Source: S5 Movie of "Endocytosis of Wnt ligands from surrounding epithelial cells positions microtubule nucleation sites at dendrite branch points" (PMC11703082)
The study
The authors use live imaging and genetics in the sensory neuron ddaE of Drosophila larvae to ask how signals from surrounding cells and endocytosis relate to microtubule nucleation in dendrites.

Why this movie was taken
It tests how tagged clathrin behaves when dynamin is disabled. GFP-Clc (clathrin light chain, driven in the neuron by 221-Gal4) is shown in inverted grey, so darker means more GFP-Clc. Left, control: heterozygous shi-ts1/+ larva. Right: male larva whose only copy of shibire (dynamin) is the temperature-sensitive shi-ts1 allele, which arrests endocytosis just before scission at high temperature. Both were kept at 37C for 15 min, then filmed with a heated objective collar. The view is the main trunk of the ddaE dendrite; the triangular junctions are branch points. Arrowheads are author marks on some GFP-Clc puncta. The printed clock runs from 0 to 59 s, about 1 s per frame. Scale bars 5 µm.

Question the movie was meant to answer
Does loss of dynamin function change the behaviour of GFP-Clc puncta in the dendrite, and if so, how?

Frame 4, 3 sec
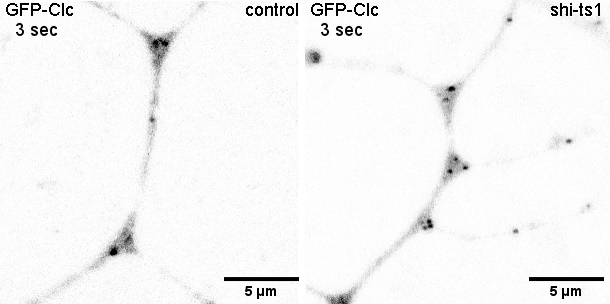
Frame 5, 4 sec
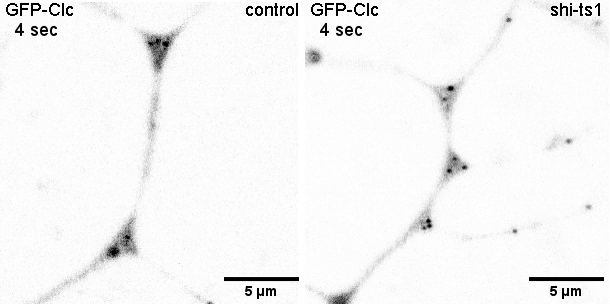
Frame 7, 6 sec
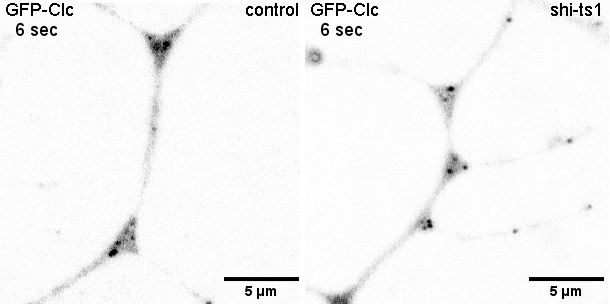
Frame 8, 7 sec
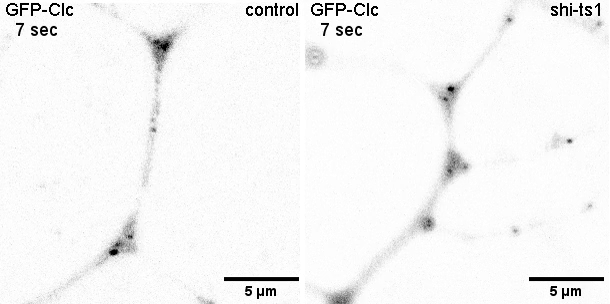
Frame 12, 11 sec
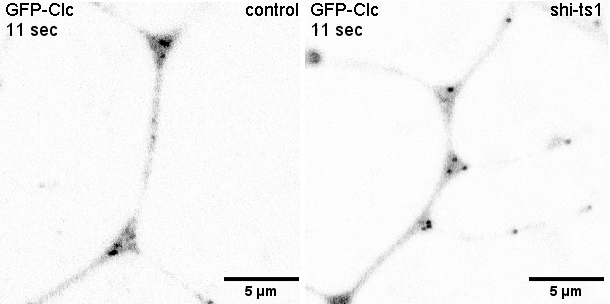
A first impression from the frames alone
One trunk clathrin punctum appears to divide into a departing carrier and a coat that stays. Seen: a single spot at 0-3 s shifts toward the lower junction from 4 s. From 7 s two spots are distinct, a fainter one at the original place and a brighter one that ends about 1.1 µm away by 11 s and pauses to about 17 s. Inference: a clathrin-bearing piece of membrane may have separated from a fixed site, which is the step expected to need dynamin, and no similar event is seen in the mutant. A carrier that had merely been parked on the coat, or had passed beside it, would look the same.

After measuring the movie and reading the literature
A clathrin dot leaves a fixed dendrite site
In one control fly neuron, one bright clathrin dot is followed by two, a dot that moves about a micrometre away and a faint one at the starting place, but the movie cannot tell whether the mover budded off or had only been resting there.

The tests that would settle this could not be run: there is no AP-2, membrane or cargo label, and the movie opens with the spots already together.

In one control dendrite, midway between two branch points, a bright GFP-Clc spot sits nearly still for four frames. Then there are two. One moves toward the lower junction, slows, and pauses about 1.1 µm away until frame 17. The other stays at the original place. A kymograph shows this plainly, and two spots fit better than one in frames 8 and 10-17, though not in 7 or 9. Both junctions hold still along the trunk. The stationary spot is still detectable, in averaged frames, at the end of the minute. The mover is lost when focus fails around frames 19-22. The observation is confirmed, as a single event.

Its meaning is open. The two parts together are about 40% dimmer than the early spot, but focus slips at departure, and a parked carrier would predict the same sum as budding. The early spot is slightly broader than the later mover and slides the other way first, which leans toward two objects side by side. Yet the slide is within the scatter of the fixed spot, and the lateral offset is not robust. The stayer is also weak just after departure, so a new coat forming in place is not excluded.

Other movies give one example each of related behaviour. In S3, a faint shaft site brightens after a punctum arrives, although it read zero just before; a branch-point spot also partly remains after a punctum leaves. In the S6 control, a shaft punctum rests and then leaves, with nothing clear left behind. None is an exact repeat. I weakly favour a resting carrier, about 50%, over budding, about 30%.

In the S5 mutant, a motion detector that finds the control event and three of three injected copies finds nothing. The paper already reports that moving puncta are rare there. One control event gives no rate, so dynamin dependence of this event is untested.

The paper states that puncta separate from and merge with stationary patches, and shows both at branch points at 3-min spacing. Rare clathrin budding from shaft structures is described in rat neurons. What remains new is one faster-sampled example on a fly dendrite shaft. Faster, thicker sampling with AP-2 or cargo would be needed to decide.

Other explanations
1. Budding of a carrier from a fixed patch (about 30%). For: co-location within about 0.1 µm, the spot dims on departure, both parts carry clathrin, and the authors report budding at branch points. Against: summed flux falls about 40% (confounded). Untested: scission, and any need for dynamin in this event. 
2. The whole spot left and a coat formed anew in the same place (about 10%). For: the stayer is weak in f7 and f9-10 and steadier from f12. Against: already 886 in f8, 1 s after the weak f7, so the early values are noisy. 
3. Chance overlap of a passing carrier (about 8%). For: movers cross a faint shaft site in S3. Against: together for at least 4 frames. 
4. Focus or drift artefact (about 2%). Against: two spots in many focused frames, stable junctions. 
Mutant: the motion score finds the control event and 3 of 3 injected copies (5.0, the ceiling); uninjected S5 mutant dendrite gives at most 2.55 in 6 segments, about 29 µm x 60 s. This shows no comparable mover there, in one cell. Against one control event it gives no rate and does not show dynamin dependence.

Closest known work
PMC11703082 (source; opened): same cells and tag; separation from and merging with stationary patches. Differs: shown at branch points, 3-min intervals. 
PMC8813055 (opened): GFP-CLCa in rat hippocampal dendrites at 5-s intervals; shaft structures stationary or moving both ways, with rare "transient budding of clathrin". Differs: species, sampling. 
PMC2731173 (opened): coated plaques in cultured cells move inward whole; here something remains. 
PMC5511353 (not opened, abstract opening): flat lattices as endocytosis hubs. 
Left as new: only one example, on a fly dendrite shaft at about 1 s per frame.

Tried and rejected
Drift or repeated frames as cause: rejected. Flux conservation: sum falls about 40%, but parking predicts the same sum and focus slips at f5-6, so it does not decide. Lateral offset as proof of two objects: not robust. Pre-departure slide as proof of a separate mover: within the fixed spot's own scatter. S3 docking site as a clean precedent: weakened by a zero reading before arrival. Mutant comparison: detector validated by injection, negative, underpowered. First script failed on a missing module.

